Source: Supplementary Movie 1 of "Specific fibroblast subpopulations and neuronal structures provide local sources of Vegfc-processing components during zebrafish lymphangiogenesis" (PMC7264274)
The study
The authors ask how the growth factor Vegfc is processed during formation of lymphatic vessels in zebrafish embryos. They study the secreted proteases Adamts3 and Adamts14, using mutants, reporter lines, cell transplantation and single-cell sequencing, and ask which cells supply the processing components.

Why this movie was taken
It is the wild-type reference for a companion movie of an adamts3; adamts14 double mutant. A living embryo, embedded in low-melting agarose with tricaine, was imaged overnight by confocal microscopy, starting at 32 hours post fertilization (hpf). The transgene flt4:mCitrine (green) labels venous and lymphatic endothelial cells. There is one panel, showing part of the trunk, with one colour. The trunk vessels the paper describes include the dorsal aorta, the posterior cardinal vein and the intersegmental vessels. The file has 31 frames; the frame interval, end time and scale are not given, and no clock or scale bar is seen in the first and last frames.

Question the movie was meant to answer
In an untreated wild-type embryo, what do the labelled endothelial cells of the trunk do overnight from 32 hpf, and does the pattern of labelled vessels change, and where?

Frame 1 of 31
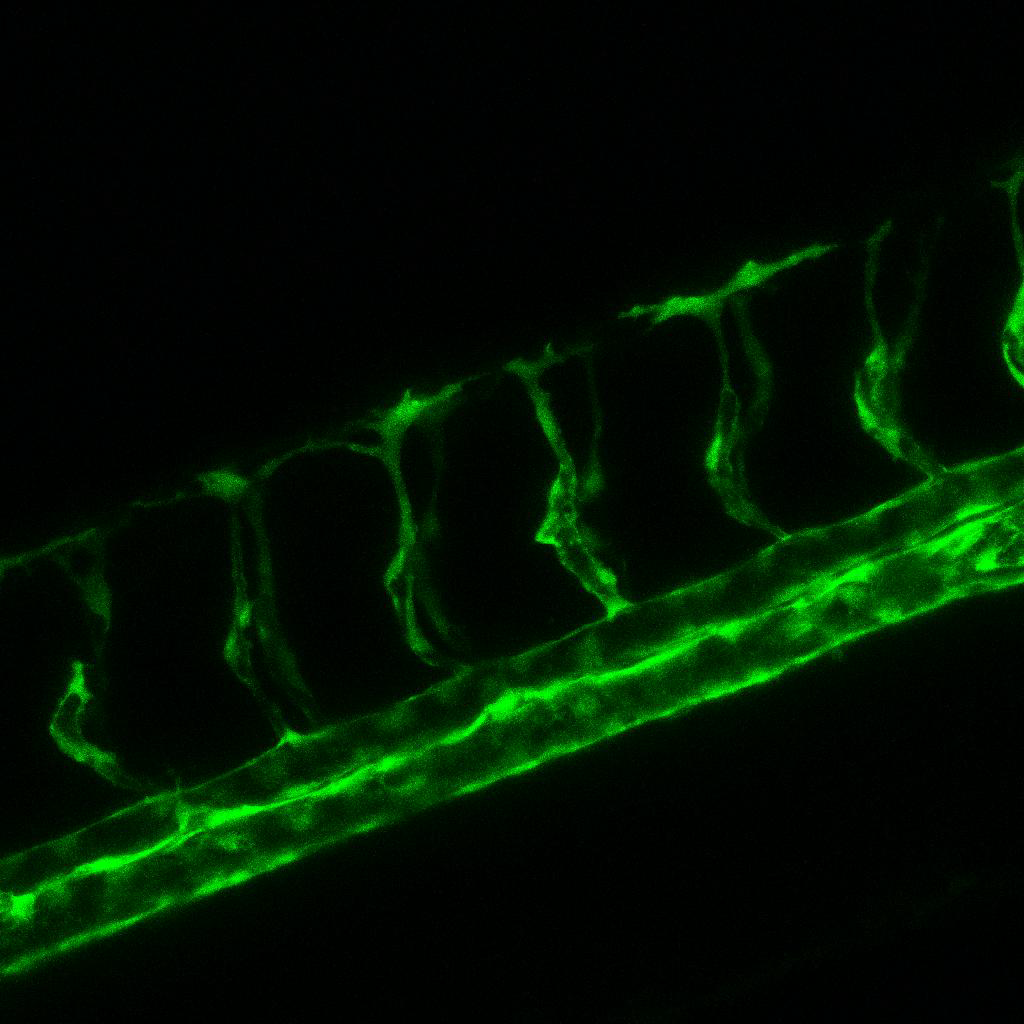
The trunk vasculature of this embryo has its primary, artery-derived network in place and is on the verge of venous sprouting. Two axial vessels run side by side: the dorsal aorta, and ventral to it the posterior cardinal vein, whose walls carry more flt4:mCitrine, as expected for venous endothelium. Intersegmental vessels rise from the aortic roof at regular intervals, often seen as left-right pairs, and their tips branch along the dorsal side into a still patchy dorsal longitudinal vessel. Their weaker label probably reflects early flt4 expression and persistent mCitrine, so it does not by itself make them veins. Some stems already enclose dark, lumen-like spaces.

From other work, Vegfc must be cleaved by secreted proteases before it fully activates Flt4 on venous cells. Those cells then leave the cardinal vein dorsally: some join intersegmental vessels and turn them into veins, while others settle at the horizontal myoseptum as lymphatic precursors. This wild-type embryo shows what normal processing supports, for comparison with the mutant lacking Adamts3 and Adamts14.

At this point no distinct labelled strand runs along the myoseptum between the intersegmental vessels. One short, bright projection from the dorsal wall of the vein, near an intersegmental base, may be an early secondary sprout; later frames must show whether it extends.

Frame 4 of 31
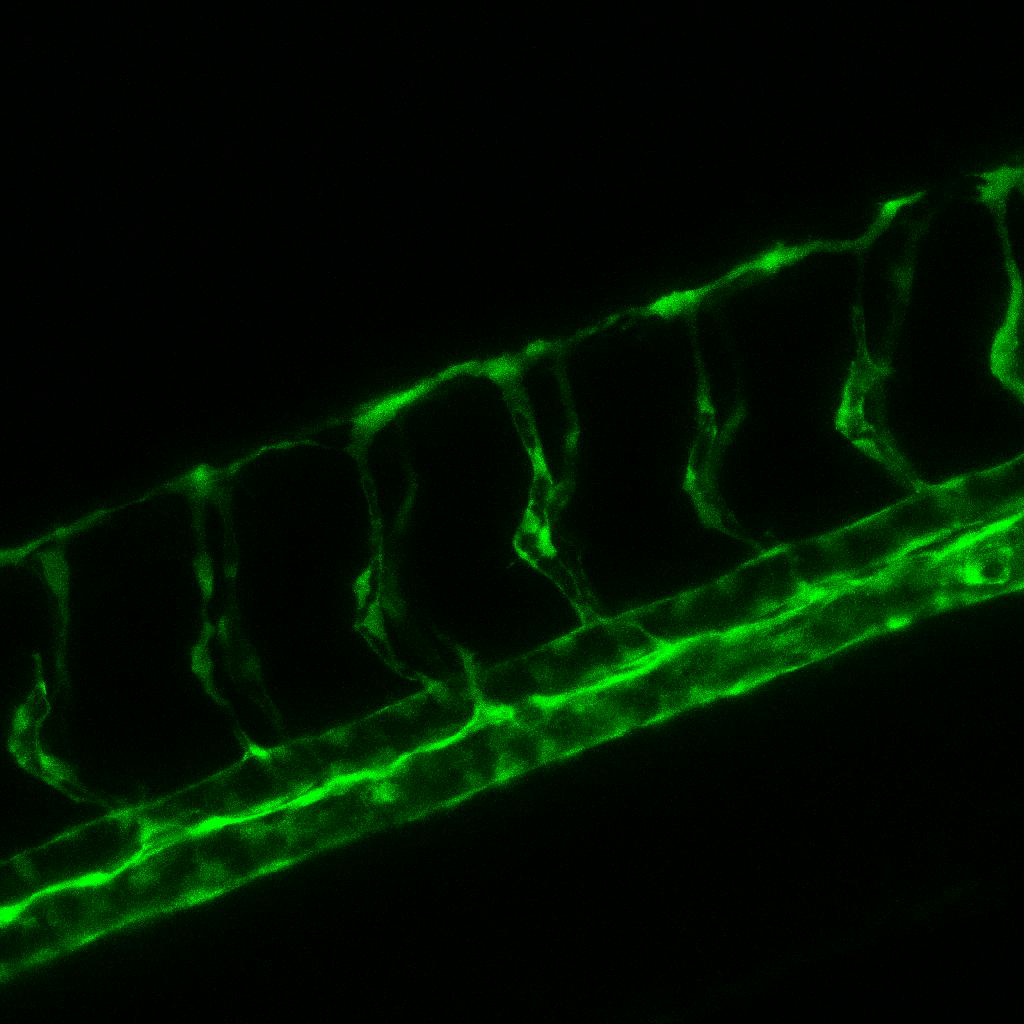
Secondary sprouting from the posterior cardinal vein has begun. Beside one intersegmental base, a strongly flt4:mCitrine-positive cell in the dorsal venous wall first put out a thin process, which then thickened and now passes along the aortic flank to just above its roof. Its bright body still sits in the vein, so the cell is reaching out but has not left. One segment over, a finer process now runs from the vein toward another intersegmental base, probably a second sprout. The short projection seen at the start has not clearly lengthened, so the sprouts do not advance in step.

This dorsal, roughly segmental outgrowth fits venous cells responding to processed Vegfc through Flt4, though the movie shows neither the ligand nor its cleavage. Whether these sprouts will join intersegmental vessels or become lymphatic precursors is still open.

Meanwhile, the intersegmental tips have bridged most gaps in the dorsal longitudinal vessel, completing primary angiogenesis as venous sprouting starts. The myoseptum still holds no labelled strand.

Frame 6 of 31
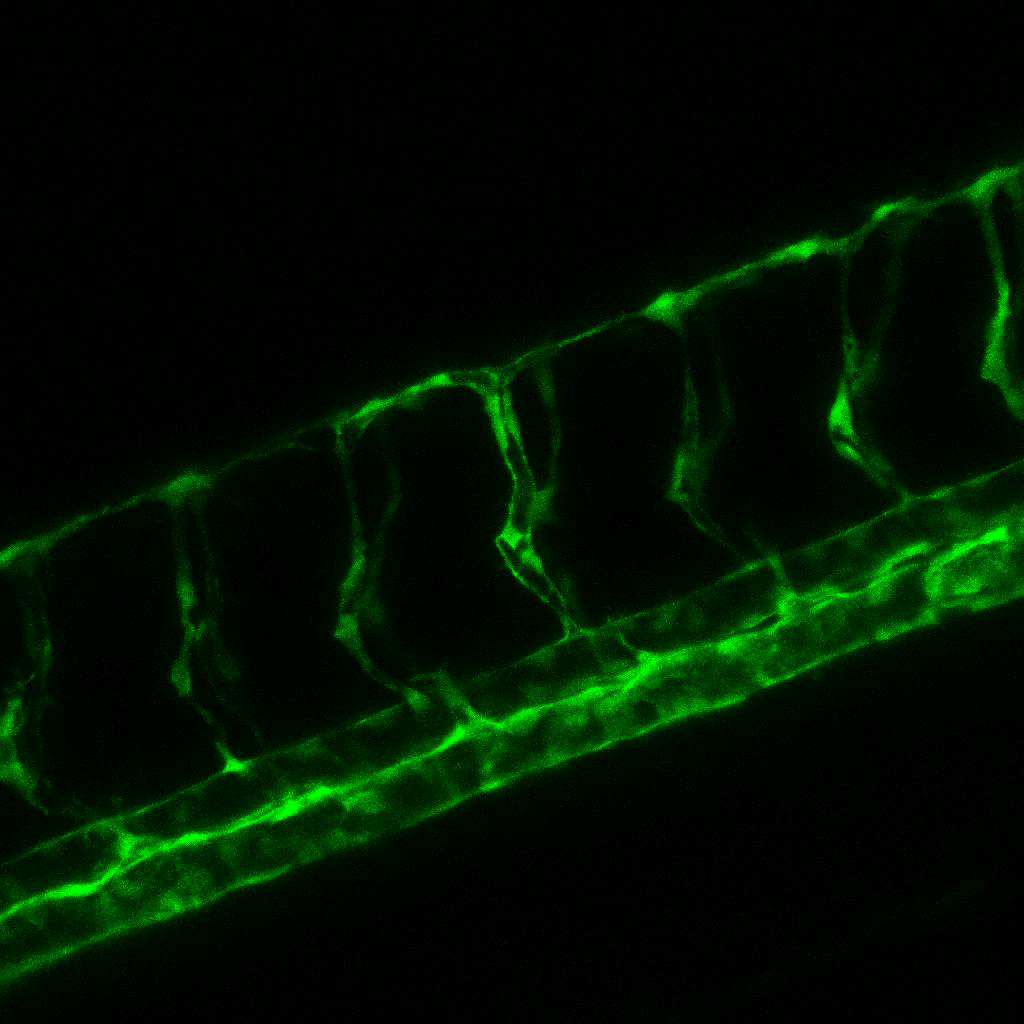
Secondary sprouting is spreading along the posterior cardinal vein, and the lead sprout now seems to be exploring an intersegmental vessel. Its base has broadened, and its tip, upright one frame ago, now bends toward the neighbouring intersegmental base. The two come close, but neither fusion nor a shared lumen is visible, so its fate remains open. Two segments away, a venous cell has gathered bright flt4:mCitrine label at the dorsal wall and sent a process past the aortic roof beside another intersegmental base. Between them, the finer process shortened and then extended again, which suggests it is probing its surroundings, probably by protrusive actin activity. Repeated outgrowth at segmental intervals fits a shared dorsal cue such as processed Vegfc, with each cell responding at its own pace.

The primary network is maturing in parallel: one intersegmental vessel now encloses a dark, lumen-like space along most of its length, and the last obvious gap in the dorsal longitudinal vessel has closed. The myoseptum still has no labelled strand.

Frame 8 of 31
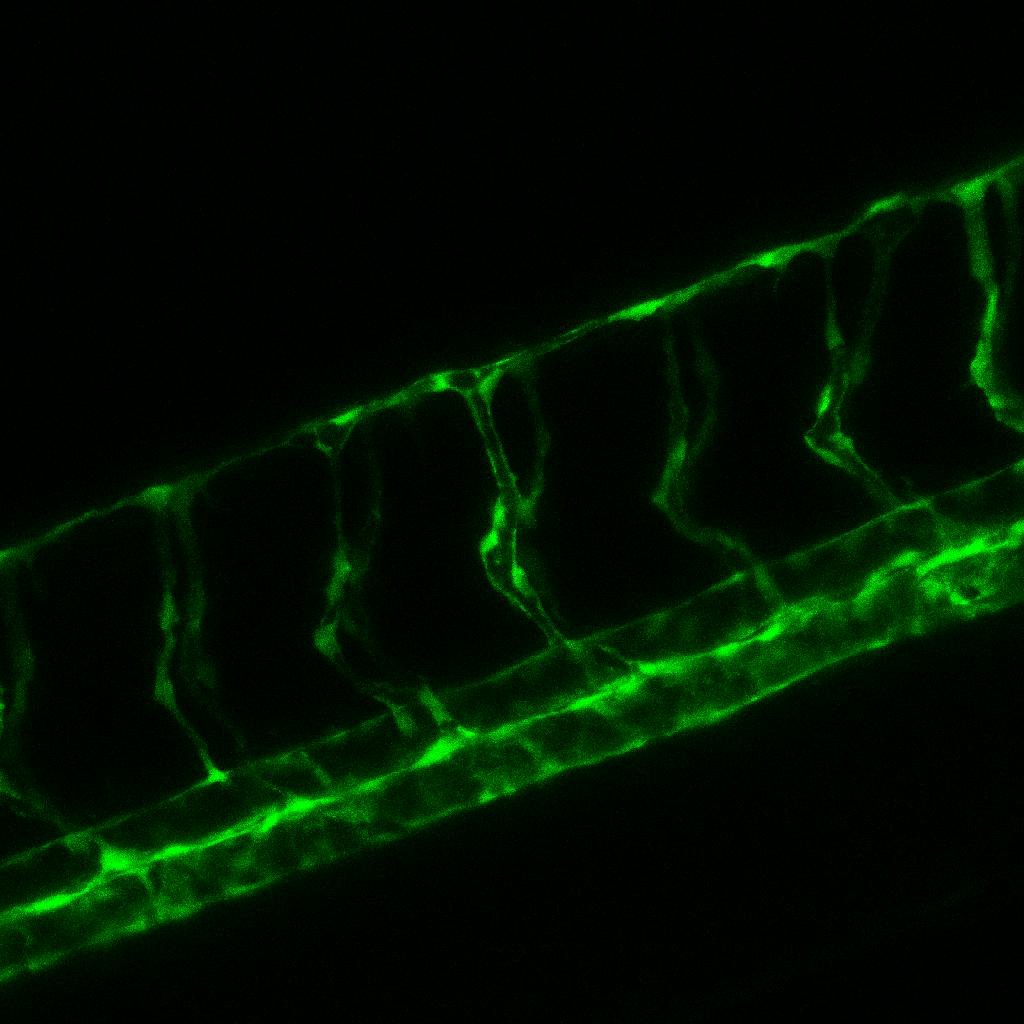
A venous sprout now appears to have joined an intersegmental vessel, the first step in making that vessel a vein. The cell that started later, two segments from the lead sprout, got there first: its process met an arched extension of the intersegmental stem, which briefly forked between sprout and aorta. The arch then thickened into one flt4:mCitrine-positive path from the cardinal vein to the stem. The aortic arm is now hard to follow, perhaps because it is regressing. No lumen or flow is resolved across the junction, so a working venous connection is not yet shown.

The lead sprout has not fused. Its bent tip straightened, put up a thin spike and is now blunt again, beside an intersegmental base that bulges toward it. The finer process between them now reaches close to its intersegmental base, and thin new processes rise from the vein in other segments. The myoseptum still has no labelled strand.

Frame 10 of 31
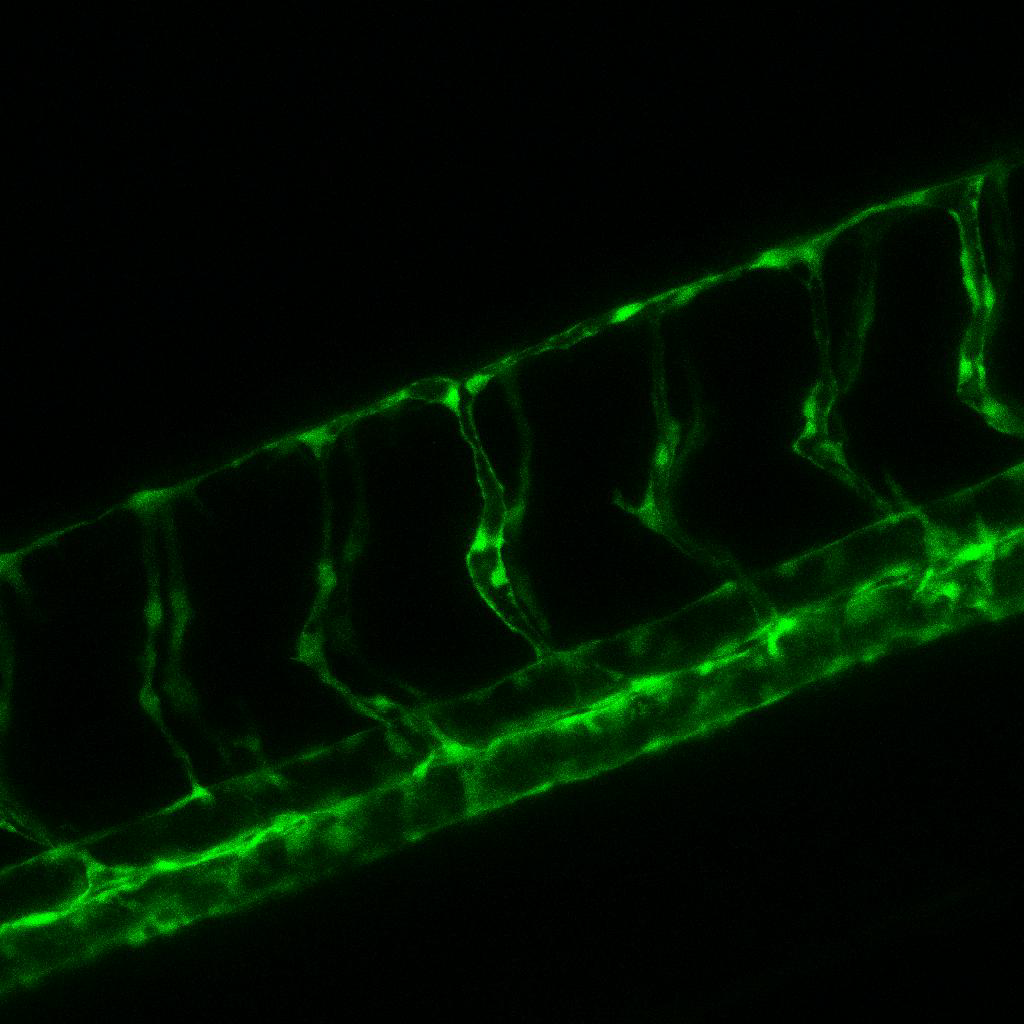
The lead sprout now appears to have joined its intersegmental vessel, the second venous link to form. Its blunt tip and the bulging intersegmental base first met above the aortic roof, and the contact then became a continuous flt4:mCitrine-positive path to the cardinal vein. The original aortic arm persists as a fainter stump, so this stem briefly has two roots. In other work, such three-way junctions resolve as the arterial root is lost; no flow is resolved here.

In the vessel that connected earlier, a short, forked process now projects from the bend at roughly the level of the horizontal myoseptum. It may be the first lymphatic precursor leaving the stem, or just a transient intersegmental protrusion; one frame cannot decide.

Elsewhere, venous processes now pass the aortic roof in two more segments, so sprouting is still spreading. The finer process next to the lead sprout remains thin. Another intersegmental vessel, until now solid-looking, shows two walls around a dark space, probably an opening lumen.

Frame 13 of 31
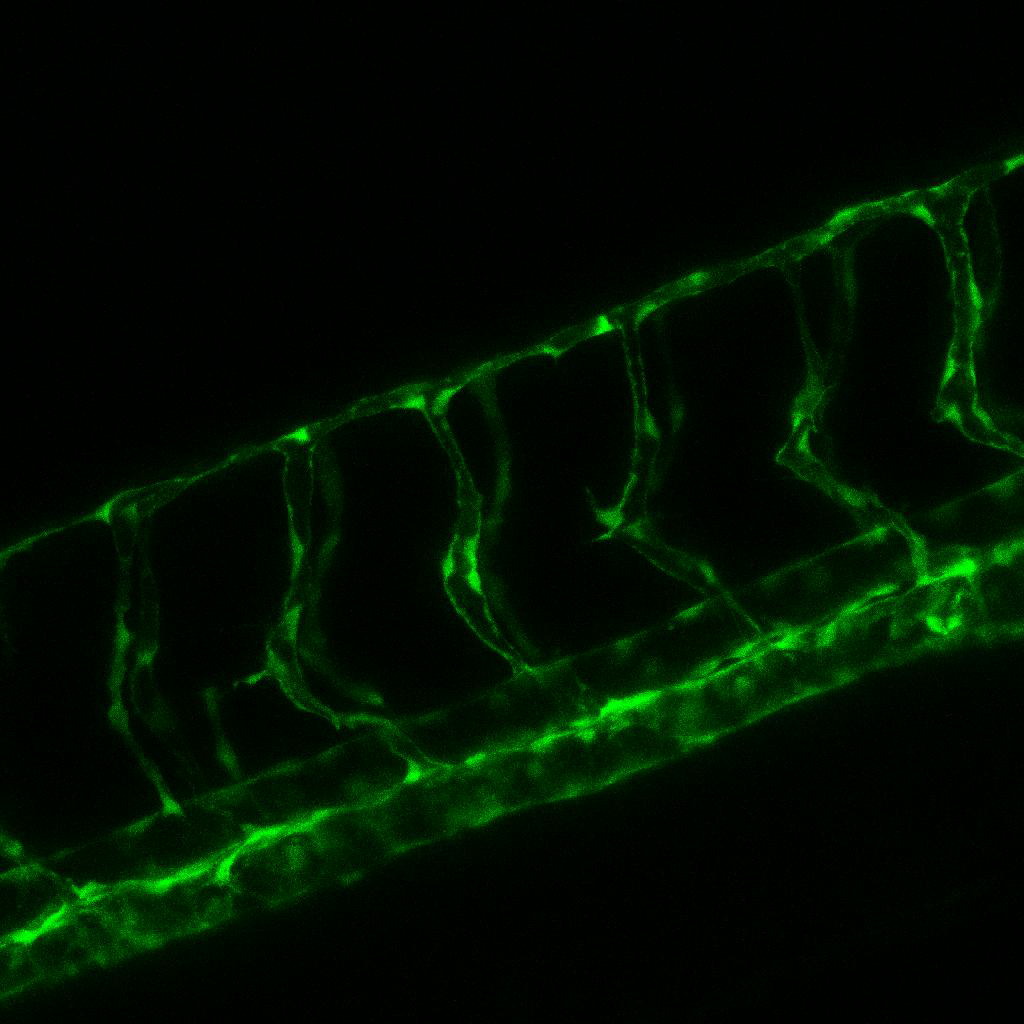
Venous sprouts are now being built into the intersegmental network, and one stem has let go of the aorta. The stump that tied the lead sprout's stem to the aorta faded and can no longer be seen, so this stem now runs only to the cardinal vein. In other work, most sprouts first form such a three-way junction, and losing the aortic root turns the vessel into a vein (PMC6737902). A third vessel, next to the one that connected first, appears to have joined the cardinal vein: the broad venous outgrowth at its base has narrowed into a continuous flt4:mCitrine-positive path. Both earlier connections now show paired walls around dark space, suggesting lumens are extending through them. More intersegmental stems and stretches of the dorsal longitudinal vessel also look hollow, though flow remains unseen.

The forked process at the first connected vessel's bend has persisted around a thicker, brighter body, favouring a cell beginning to leave over a passing filopodium. A similar process has emerged from the lead sprout's vessel. Between segments, an elongated cell has climbed past the aorta to about myoseptum level without visibly joining a stem. These are candidate lymphatic precursors, but no strand yet links them along the myoseptum.

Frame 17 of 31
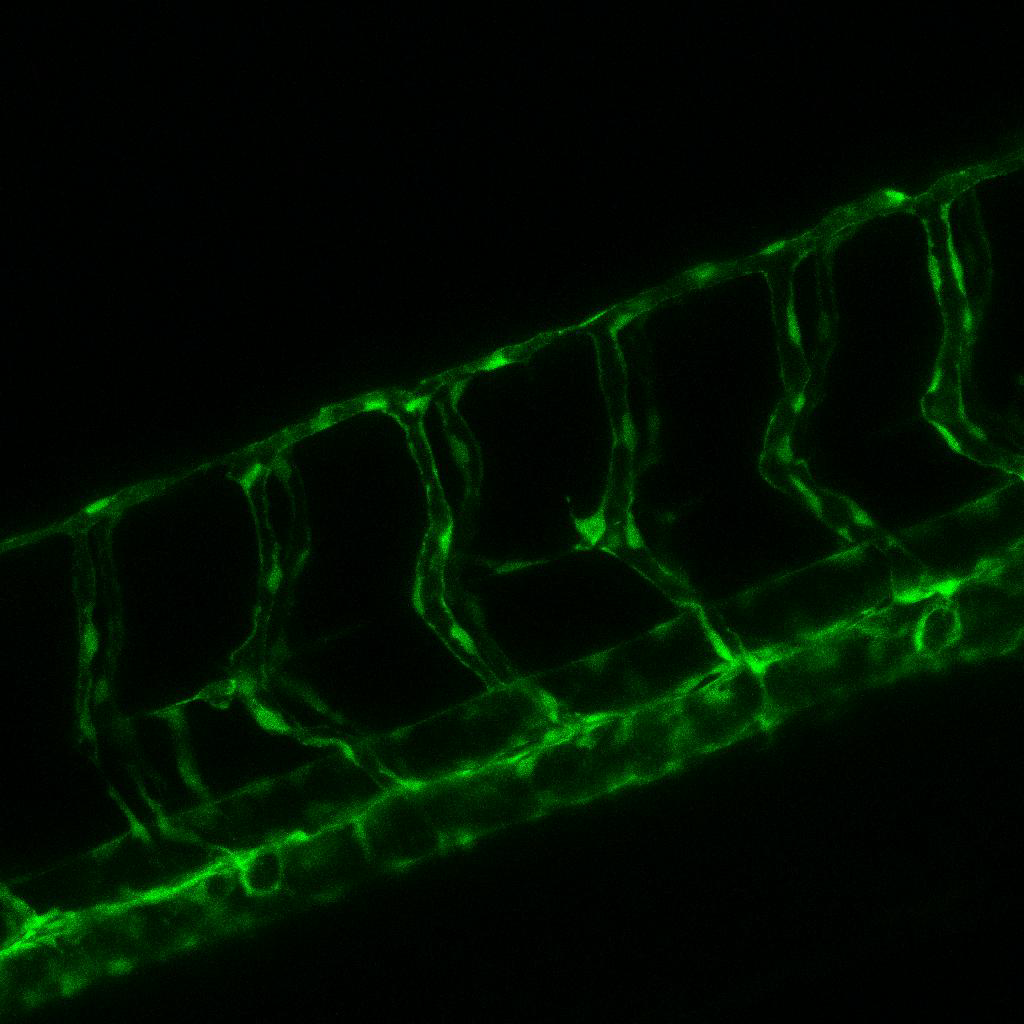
Cells have begun to link up along the horizontal myoseptum, the first sign here of the route that other work identifies as the lymphatic precursor path. The cell body at the first connected vessel's bend has enlarged, and a thin strand running from it toward the neighbouring vessel, faint at first, has thickened around its own elongated, flt4:mCitrine-positive body. That body appeared beside the neighbouring segment's dimmer, paired vessel, so it may have come from there rather than from this stem. The lead sprout's vessel has extended its process in the same direction, to the top of the free-climbing cell, and the two now seem to touch. This cell therefore probably reached the myoseptum straight from the vein. On the other side of the first connected vessel, a small, dim, spiky cell has also appeared at this level with no clear attachment to a stem. Lymphatic identity remains an inference.

Below, the once-fine process between the two early sprouts has become a broad outgrowth reaching the paired stem bases there, and another venous process now meets the stem beyond the free cell, whose own aortic root is still bright. Lumens have widened in several stems, without resolved flow.

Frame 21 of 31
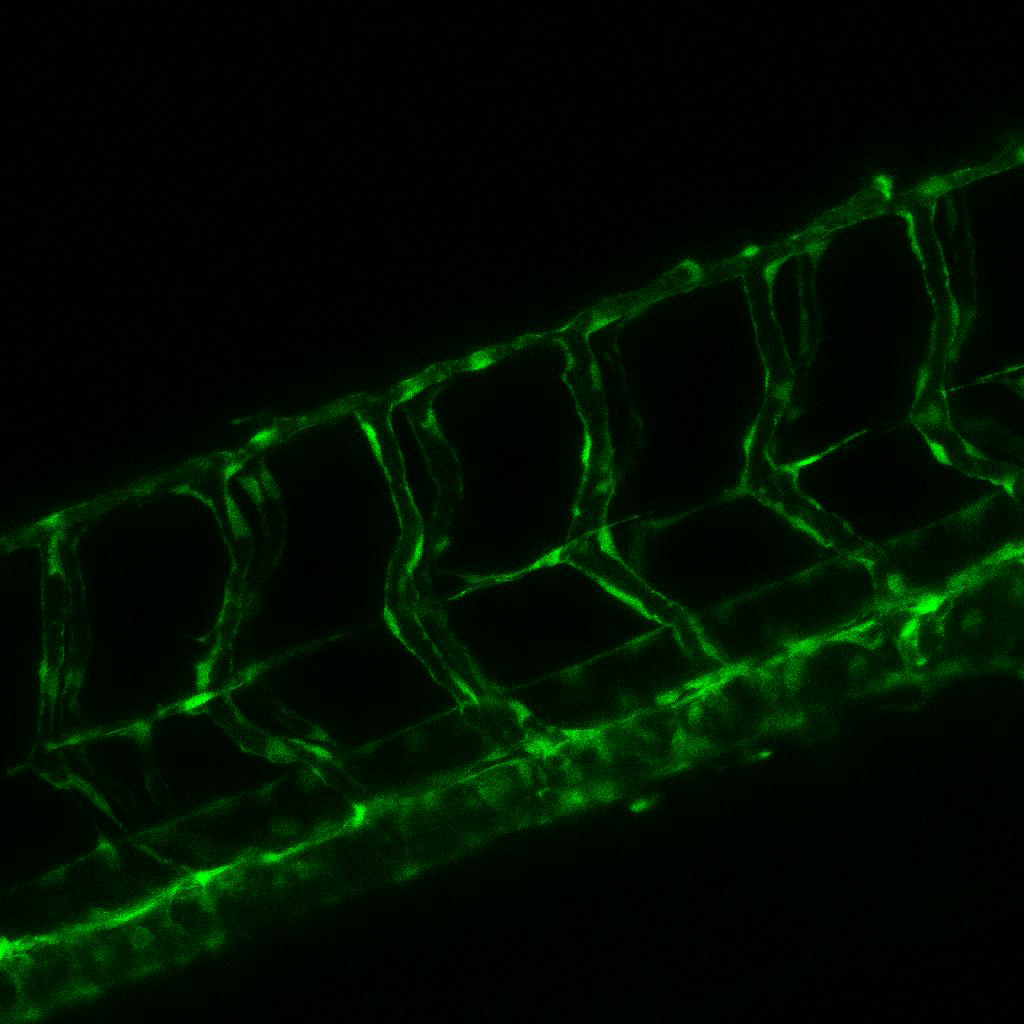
Candidate lymphatic precursors are now spreading along the horizontal myoseptum in several segments at once. At the first connected vessel's bend, the compact, spiked cell body flattened and elongated across the stem. Its flt4:mCitrine-positive strand thickened and now ends in a fork just short of the middle stem. One prong reaches that stem's dimmer, paired vessel, so the fork may be two overlapping cells and the origin of the earlier body stays open. On the other side, the dim isolated cell now has a strand running to the third connected vessel.

Beside the lead sprout's vessel, the free-climbing cell's top has merged into a strand reaching the next stem. Its ventral limb dimmed to about half but still hangs toward the aorta, as if the cell body has moved onto the myoseptum. At the third connected vessel, a faint strand from the next stem spanned the gap first; over the latest two frames a bright body then left the third vessel's bend along it.

The middle stem keeps its base on the aortic roof, so it is probably still an artery, and strands approach it from both sides. The stem beyond the free cell has instead joined its venous process, leaving only a thin bridge to its aortic root. One venous sprouting wave thus probably supplies both veins and precursors.

